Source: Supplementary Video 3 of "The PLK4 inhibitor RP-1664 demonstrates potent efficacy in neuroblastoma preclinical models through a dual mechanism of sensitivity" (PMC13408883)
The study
The authors test how RP-1664, a drug that inhibits PLK4 (a kinase needed for centriole duplication), affects neuroblastoma cells and non-cancer control cells, and use live imaging to follow individual cells through mitosis.

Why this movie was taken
It shows RPE1-hTERT Cas9 TP53 wild-type cells, an immortalised human line used as the 'normal' cell control. The supplement lists this video as the one without RP-1664, for comparison with RPE1 videos at 50 nM RP-1664; the main text cites all three RPE1 videos together when discussing treated cells, so the untreated label is not fully certain. Microtubules are yellow (SPY555-Tubulin) and DNA is red (SPY650-DNA). Single field, live, confocal high-content microscope, 40x water objective, 37 °C. The methods give one image every 4–5 min for about 6 h; this file has 18 frames, and which part of the recording they cover is not stated. No clock or scale bar is seen in the frames supplied.

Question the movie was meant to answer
How do these control cells go through mitosis, and how are their microtubules and DNA arranged as they do so?

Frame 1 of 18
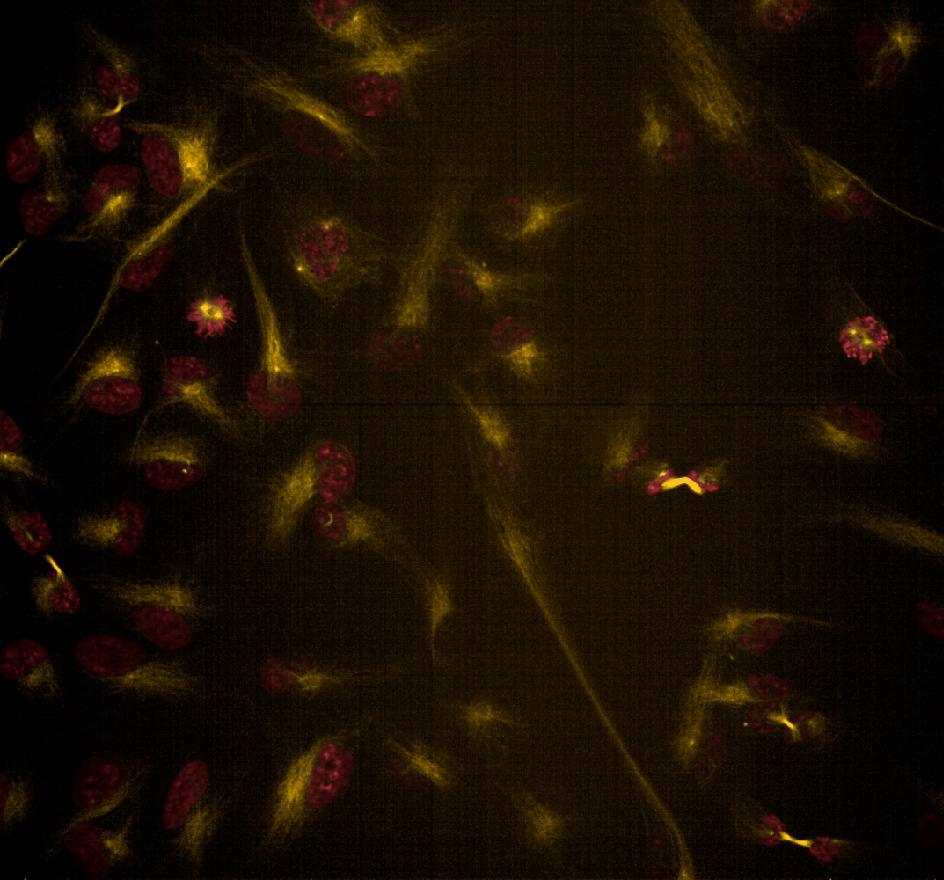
RPE1 cells are flat, non-cancer epithelial cells that should divide on two centrosomes. PLK4 triggers each centriole to make one copy per cycle, so a cell normally enters mitosis with two poles that organise one bipolar spindle. The tubulin and DNA dyes let us count poles and follow chromosomes, but they don't label centrioles, so a tubulin focus is only a proxy for a centrosome. The test is whether these presumably untreated controls, with working p53, build two-pole spindles and split their DNA evenly.

The population is unsynchronised and cycling. Most cells are in interphase, with microtubules fanning from beside a smooth nucleus, probably from the centrosome. One cell looks to be in prophase: its chromatin is condensing into a speckled nucleus, and two tubulin foci sit nearly a nuclear diameter apart on its edge, as when centrosomes separate before envelope breakdown. Nearby, a prometaphase cell holds its chromosomes in a rosette, arms outward, around two close tubulin-rich foci, probably a young spindle seen obliquely. At the far side, another cell's condensed chromosomes surround two distinct tubulin foci that have gathered little spindle tubulin yet, so it is probably slightly younger. Elsewhere, sister chromatin masses or nuclei are joined by dense microtubule bundles, the midzone and later midbody of cells finishing division, so several cells have already separated their DNA into two.

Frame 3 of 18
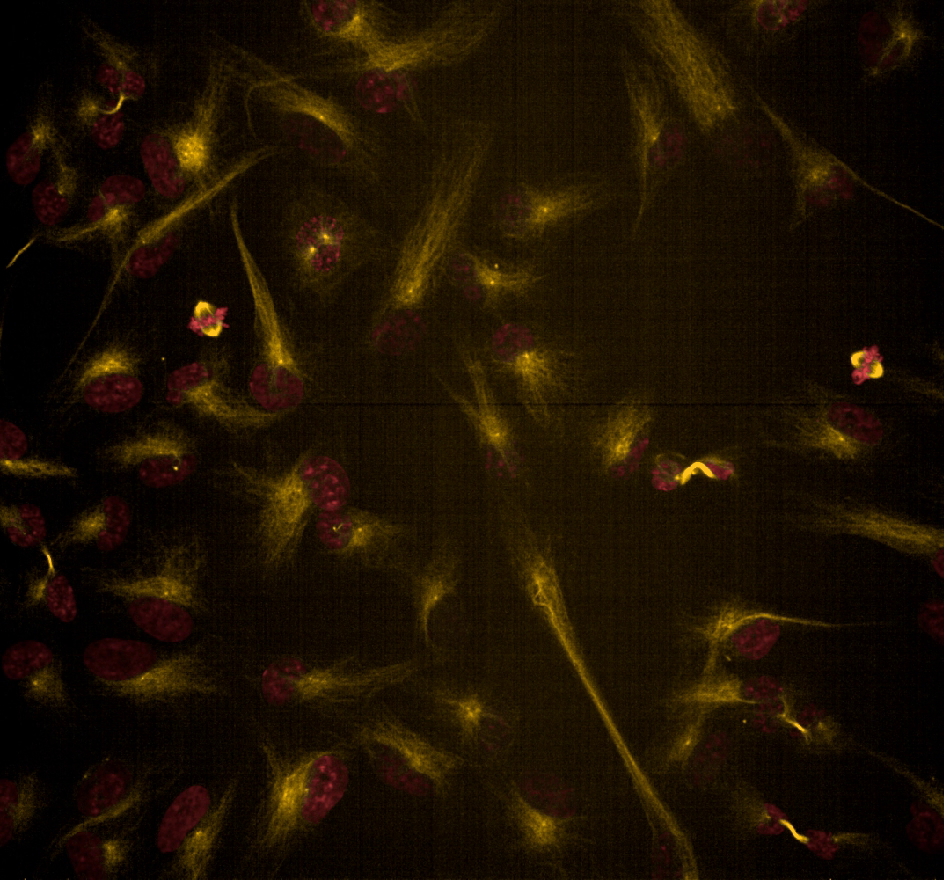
Two cells have turned their early spindles into bipolar ones, and they did most of it within one interval, about 4–5 min at the stated rate. In both the rosette cell and the far-side cell, the two tubulin foci moved apart and grew into dense opposed caps, with the chromosomes between them; in the rosette cell the projected distance between poles roughly doubled. Microtubules growing from the poles and around chromatin are probably being sorted by motors such as Eg5 while kinetochores capture their ends. Both chromosome masses remain ragged, so alignment is incomplete.

The prophase cell is still preparing. Its two tubulin foci have brightened and converged over the nucleus, their projected gap falling from nearly a nuclear diameter to about a third of one, while the chromatin becomes coarser. The nucleus keeps its size and tubulin has not yet flooded it, so the envelope is probably intact. In other RPE1 work, centrosomes settle on the nucleus's shortest axis before the envelope becomes permeable (PMC10791920); in a flat cell that axis may run top to bottom, which would bring separated centrosomes together in this view. That is a guess without depth information.

In the cell between them finishing division, the midzone narrows and buckles while the daughter nuclei swell and round up, consistent with chromatin decondensing and the midzone compacting toward a midbody.

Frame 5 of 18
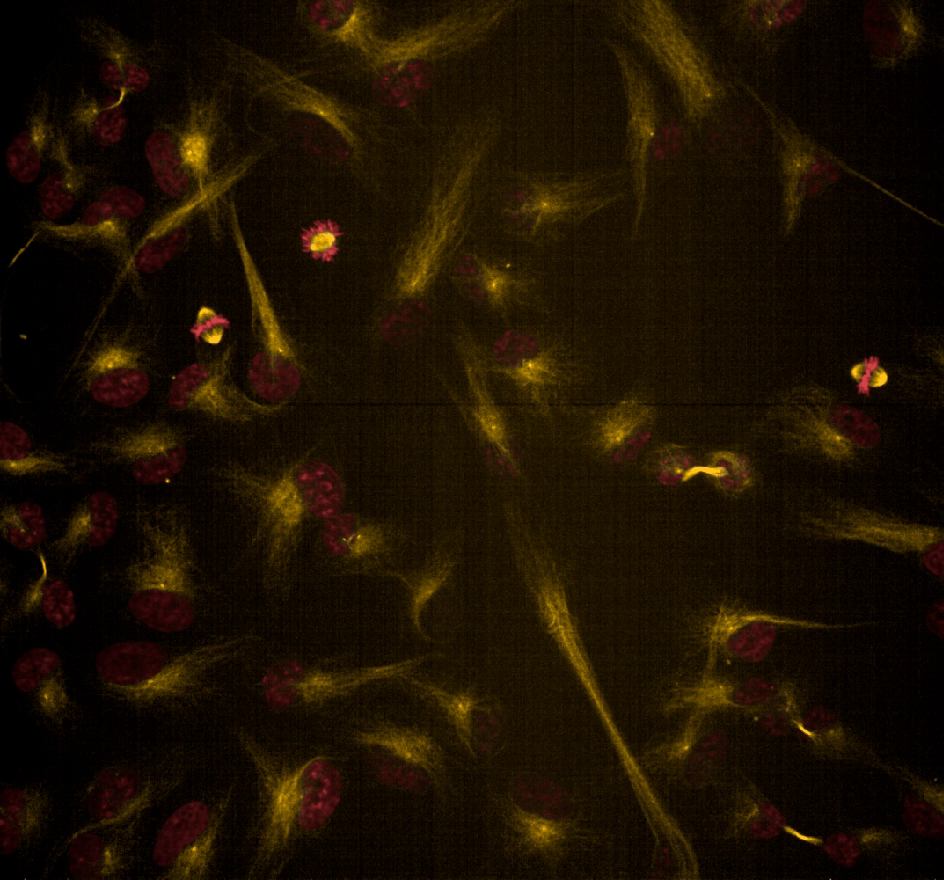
The former prophase cell has lost its nuclear envelope and entered prometaphase, and its spindle has assembled quickly. Its condensed chromosomes first spread as separate threads around two tubulin foci lying almost on top of each other, and tubulin signal within the nuclear disc rose to about twice that around it. In other human cells, tubulin floods the nucleus when the envelope becomes permeable (PMC5778756), so breakdown probably falls in this step. One interval later the chromosomes had drawn into a tight rosette around a dense microtubule core. A rosette could mean a monopolar spindle, but the two foci just before it favour two poles viewed nearly end-on.

The two bipolar cells have gathered their chromosomes into narrower plates between opposed tubulin caps. This is congression to metaphase or close to it, probably through kinetochore capture and chromosome-pushing motors. Neither has split its sisters, as expected while the checkpoint or APC/C activation still holds cohesion.

In the dividing cell between them, the buckled midzone has straightened, and microtubules now curve around both daughter nuclei, suggesting that interphase arrays are re-forming. The lower daughter pair has moved farther apart, drawing its bridge thinner, without visible severing.

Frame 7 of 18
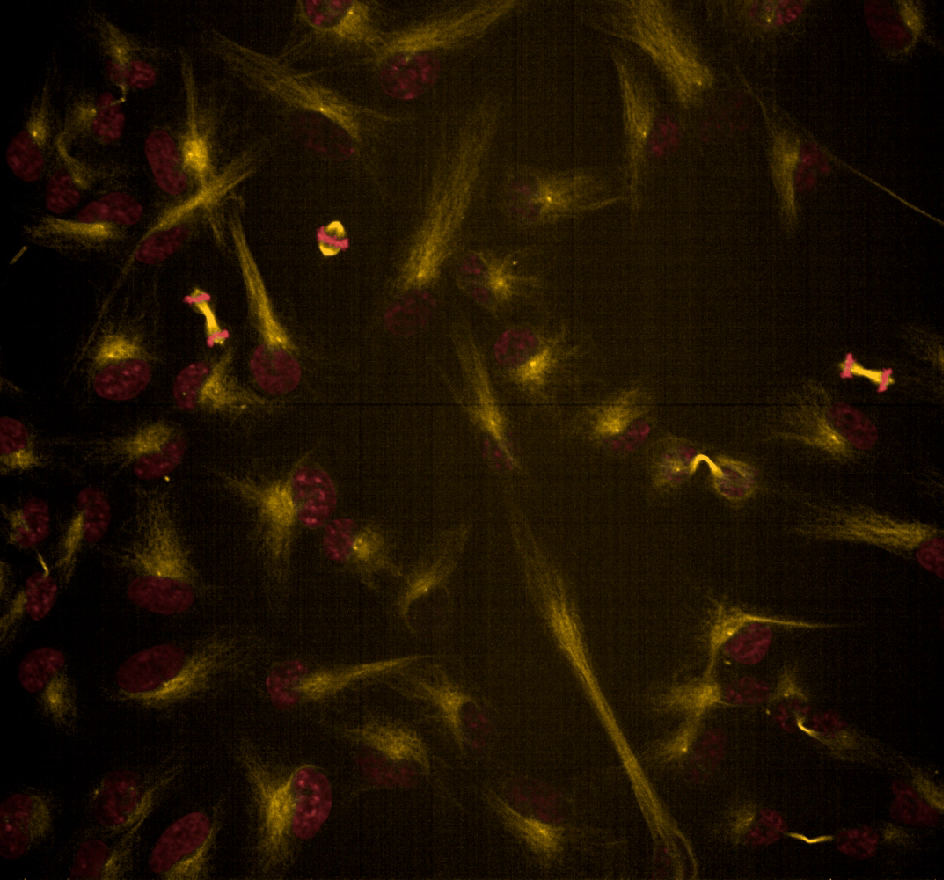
The two metaphase cells have passed the spindle checkpoint and split their sisters. APC/C has probably triggered securin and cyclin B destruction, freeing separase to cut cohesin. Their chromatids first moved apart under tubulin-rich polar caps with only sparse microtubules between them. One interval later (about 4–5 min if the stated rate applies), the polar caps had shrunk and a dense bundle joined the two masses, which sat farther apart. This looks like anaphase A giving way to spindle elongation and central-spindle assembly, probably with PRC1 and KIF4A crosslinking antiparallel microtubules. The waisted bundle suggests furrow ingression, though no membrane is labelled. No lagging chromatin is evident in either cell, and the sister masses carry nearly equal DNA signal.

The rosette cell has now revealed two opposed poles and aligned a compact plate, so its spindle was bipolar and seen nearly end-on, not monopolar.

In the older dividing cell, the midzone has buckled into an arch again. An older daughter pair, among the crowded cells beyond the first rosette cell, has lost most of its bridge microtubules within one interval: a continuous bundle is now a bright dot with faint strands on both sides. This is consistent with microtubule loss before abscission, though membrane severing can't be judged.

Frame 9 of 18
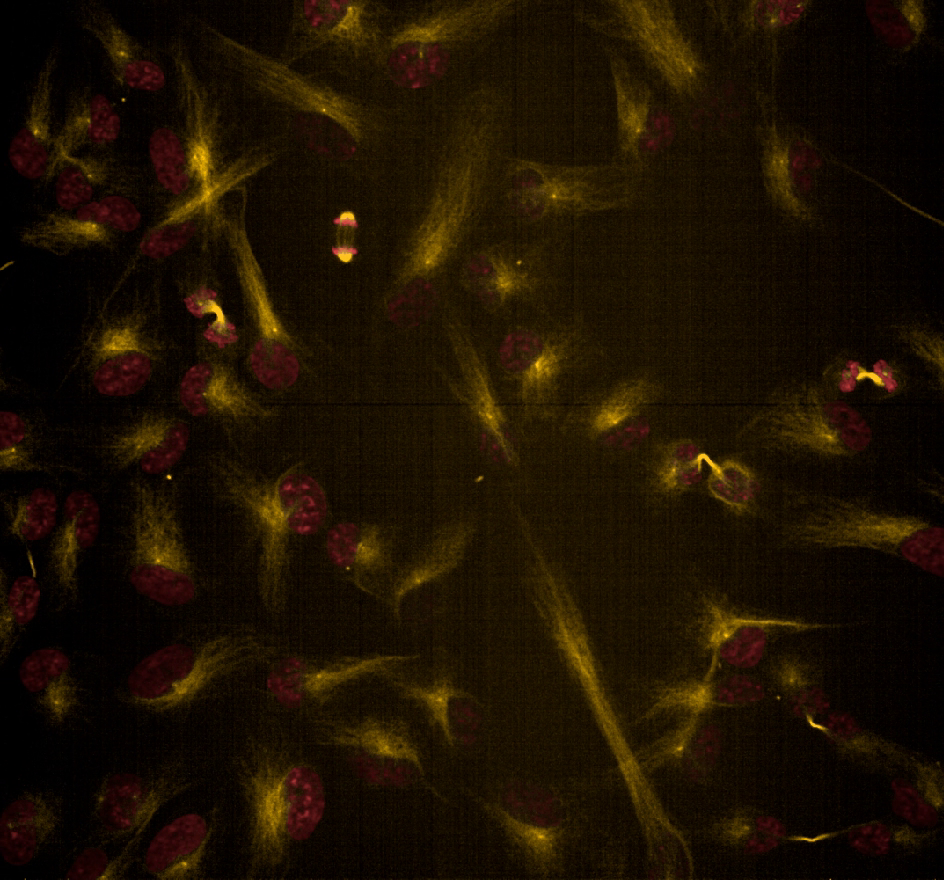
The third mitotic cell, the former rosette, has now passed the checkpoint. It held a tight metaphase plate for one more interval, then split it cleanly: two compact chromatid sets sit against bright polar caps, with only sparse microtubules and no visible lagging chromatin between them. The poles also lie farther apart than at metaphase, so chromatid-to-pole movement and spindle elongation overlap here. From the compact rosette to anaphase took roughly 16–20 min at the stated rate, arguing against a prolonged checkpoint arrest.

The two earlier anaphase cells have entered telophase. Their chromatin masses broaden, dim and curl, consistent with decondensation and nuclear reformation as Cdk1 activity falls. The masses sit slightly closer together while the stiff central bundle shortens and bows, perhaps compressed between daughters; faint new microtubules surround the far-side pair.

In the older dividing cell, the bridge has thinned to a sharp kink. In the crowded pair the strands beside the bright dot have nearly gone, leaving what is probably a midbody between the daughters. Losing microtubules on both flanks is a step that precedes membrane scission in other cells (PMC10908825), so abscission remains unproven.

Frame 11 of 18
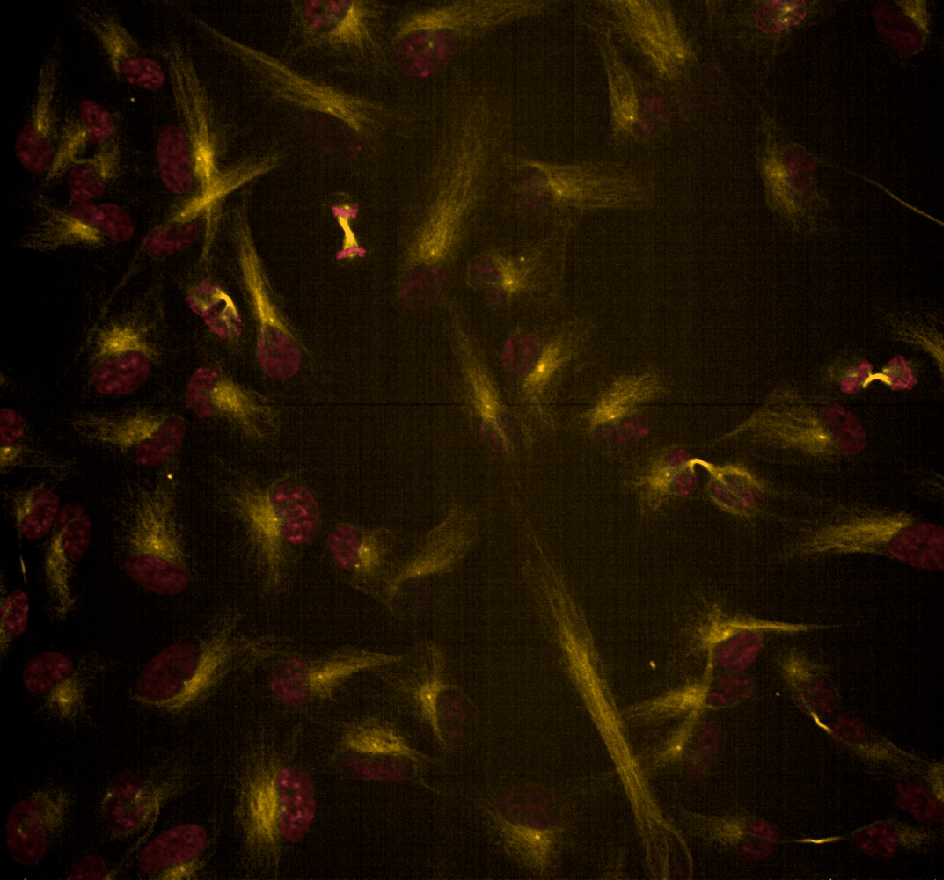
The third mitotic cell has moved from anaphase into central-spindle assembly, repeating the order seen in the first two. Within one interval its polar caps shrank, its chromatid sets moved outward and a dense bundle replaced the sparse midzone; separation then slowed as the bundle narrowed in the middle. Falling Cdk1 activity probably drives this switch by letting PRC1 and KIF4A engage antiparallel microtubules, while the waist is consistent with furrowing. No lagging chromatin is visible.

The two telophase cells now diverge. The far-side nuclei round up and move apart along a thinning bridge, whereas the other pair lies almost side by side, its bundle bowed outward. Daughter-cell repositioning could explain this, but without a membrane marker I can't exclude furrow regression.

The older cell's sharp kink has relaxed into a smooth arch, so the bridge is bending rather than breaking there. The lower pair's bridge has straightened as its nuclei separated, suggesting that the daughters pull on it as they migrate.

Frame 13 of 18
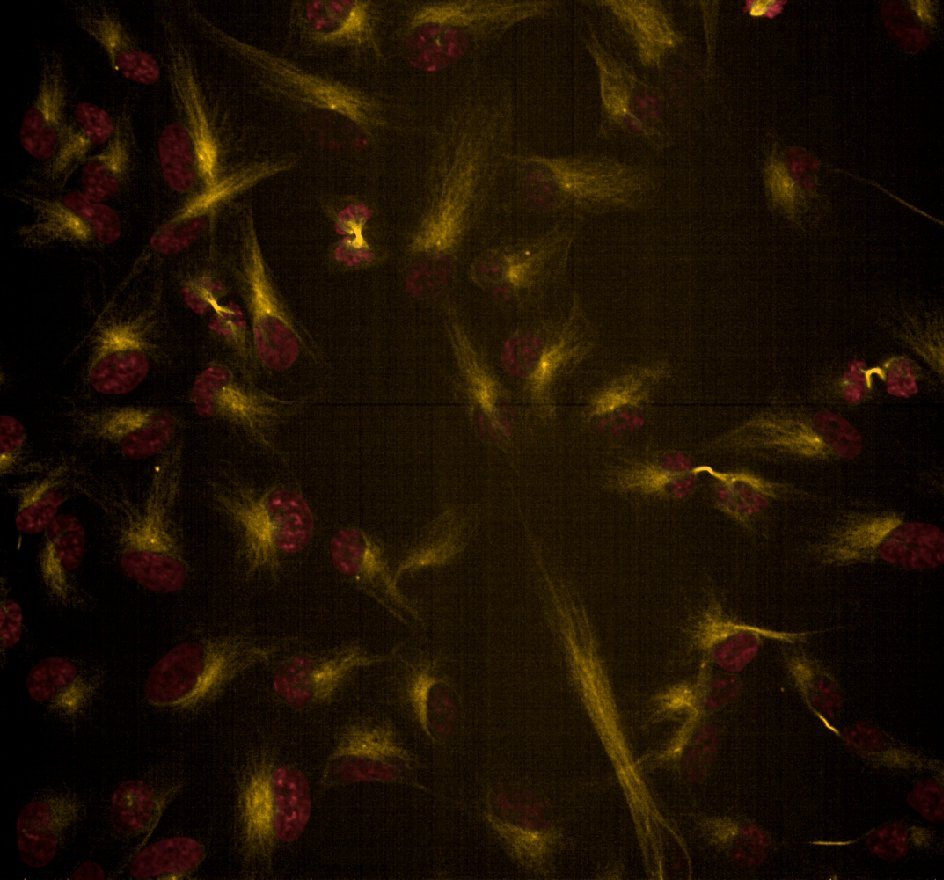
A new cell has entered mitosis at the field's upper edge: its speckled chromatin tightened into a ring around two close tubulin foci, then surrounded a much denser microtubule mass. As in the former rosette cell, this suggests envelope breakdown followed by rapid spindle assembly. The two foci predict two poles, but the field's edge now cuts the cell, so its finished spindle can't be judged. Near the lower edge, another cell's two tubulin foci, last seen on opposite sides of its nucleus, have converged over it. The first prophase cell did the same before its envelope broke down, so this cell may be next.

The third mitotic cell has reached telophase. Its chromatin masses broaden and curl as the central bundle shortens and pinches, while new microtubules spread around the chromatin, consistent with falling Cdk1 activity. In the close-lying telophase pair, the bowed bundle has become a narrow waist with microtubules splaying into both daughters, and the nuclei have separated. That weakens my furrow-regression concern.

The far-side bridge bends more sharply between rounding nuclei. In the older cell, arrays extend away from the bridge on both sides, probably as the daughters respread. The bottom pair's bridge no longer visibly reaches one daughter, suggesting one-sided microtubule loss before abscission, though membrane severing remains unproven.

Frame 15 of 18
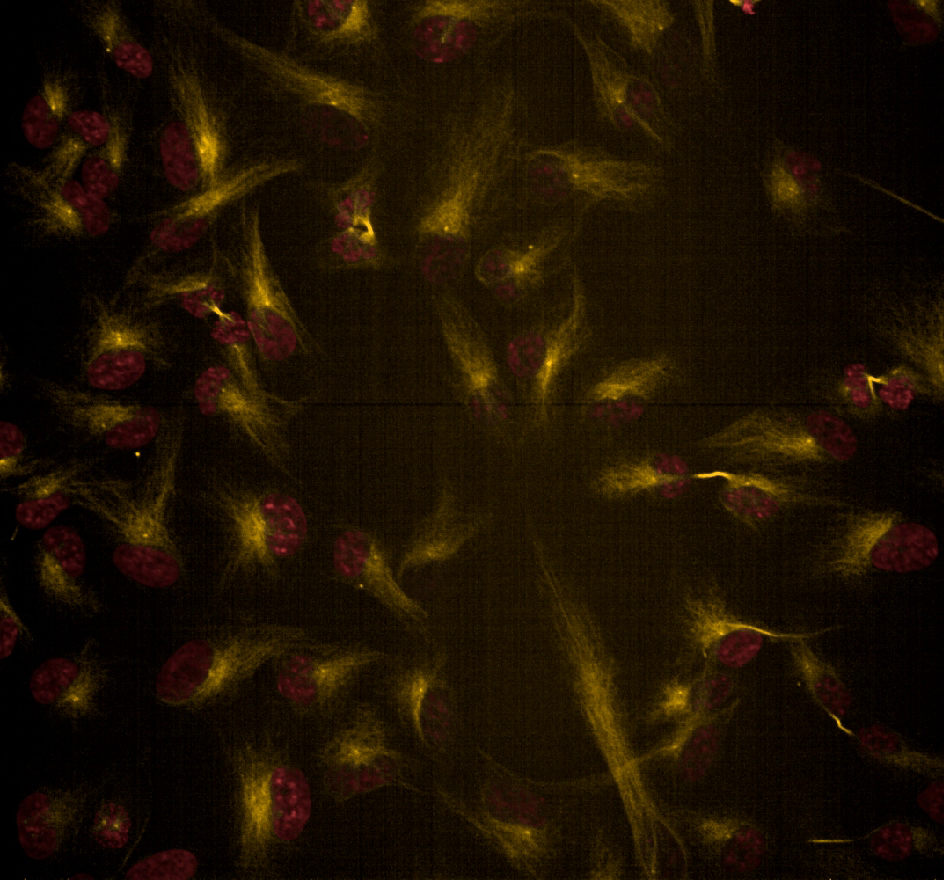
The dividing cells are now respreading as two daughters each. In the close-lying pair, the waist has thinned and interphase-like arrays extend from both nuclei away from the bridge. This further weakens the furrow-regression concern and suggests each daughter is rebuilding its own microtubule network.

The third mitotic cell trails it along the same path. Its central bundle first leaned, then bowed into a C while the chromatin broadened and dimmed and faint microtubules spread outward. Cleavage pressing from one side could displace the bundle, but no membrane is labelled. In the far-side pair, the nuclei have moved slightly closer and the bridge has thinned to a bent remnant. The older cell's arch has nearly straightened as its nuclei moved apart, again fitting bridge tension from spreading daughters.

Near the lower edge, the cell whose tubulin foci had converged is now in late prophase or just past it: its nucleus has shrunk and become coarsely speckled, its surrounding microtubules have thinned, and two tubulin foci brighten close together over it. Two foci make a bipolar spindle likely. The upper-edge mitotic cell has mostly left view, so its outcome is unknown.

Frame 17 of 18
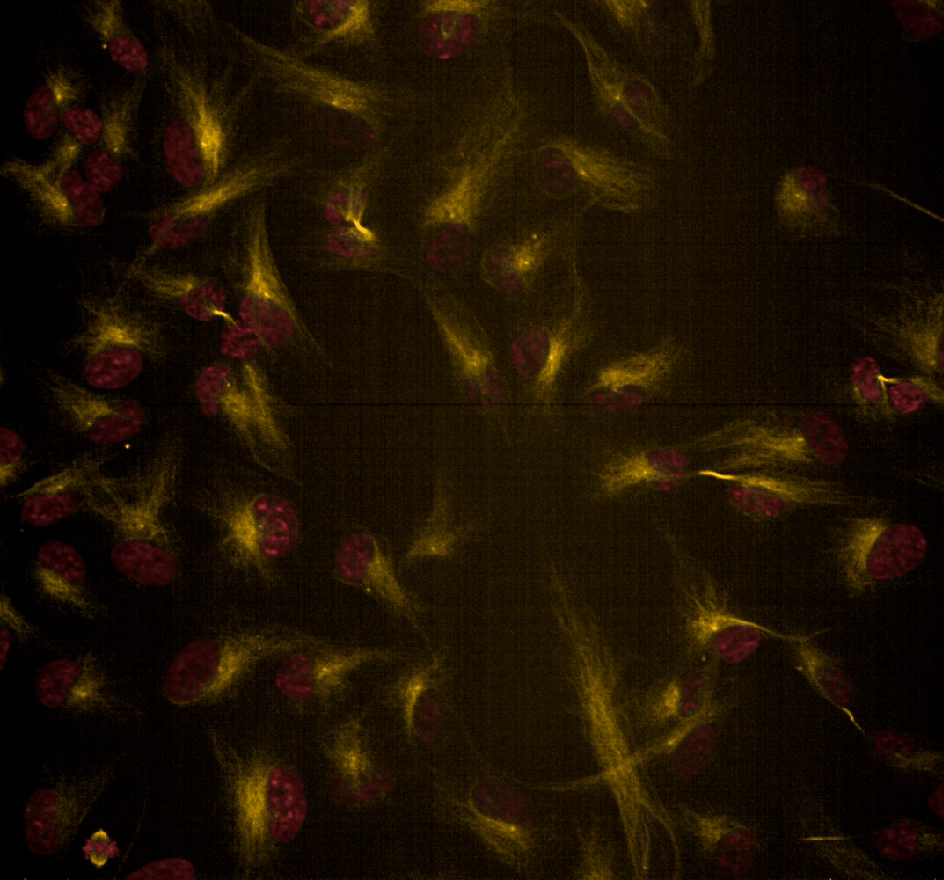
The cell that was probably in prophase near the lower edge has entered mitosis and built a bipolar spindle, confirming that reading. Within one interval its chromatin condensed into a clumped ring around bright tubulin foci, as expected once the envelope breaks down. By the next, two dense polar caps faced each other across a ragged chromosome band. That is roughly 8–10 min at the stated rate. Kinetochore capture and motor-driven sorting probably explain the speed. Alignment looks incomplete, and no third pole is visible.

The third mitotic cell's C-shaped bundle has straightened into a slanted bridge displaced to one side, with microtubules splaying toward the daughters. This fits off-centre furrowing, but without a membrane marker I can't exclude regression.

The older cell's bridge is now nearly straight, merging with one daughter's array but fading before the other nucleus, suggesting asymmetric microtubule thinning before abscission. The far-side daughters' nuclei have rounded and smoothed, consistent with continued decondensation.

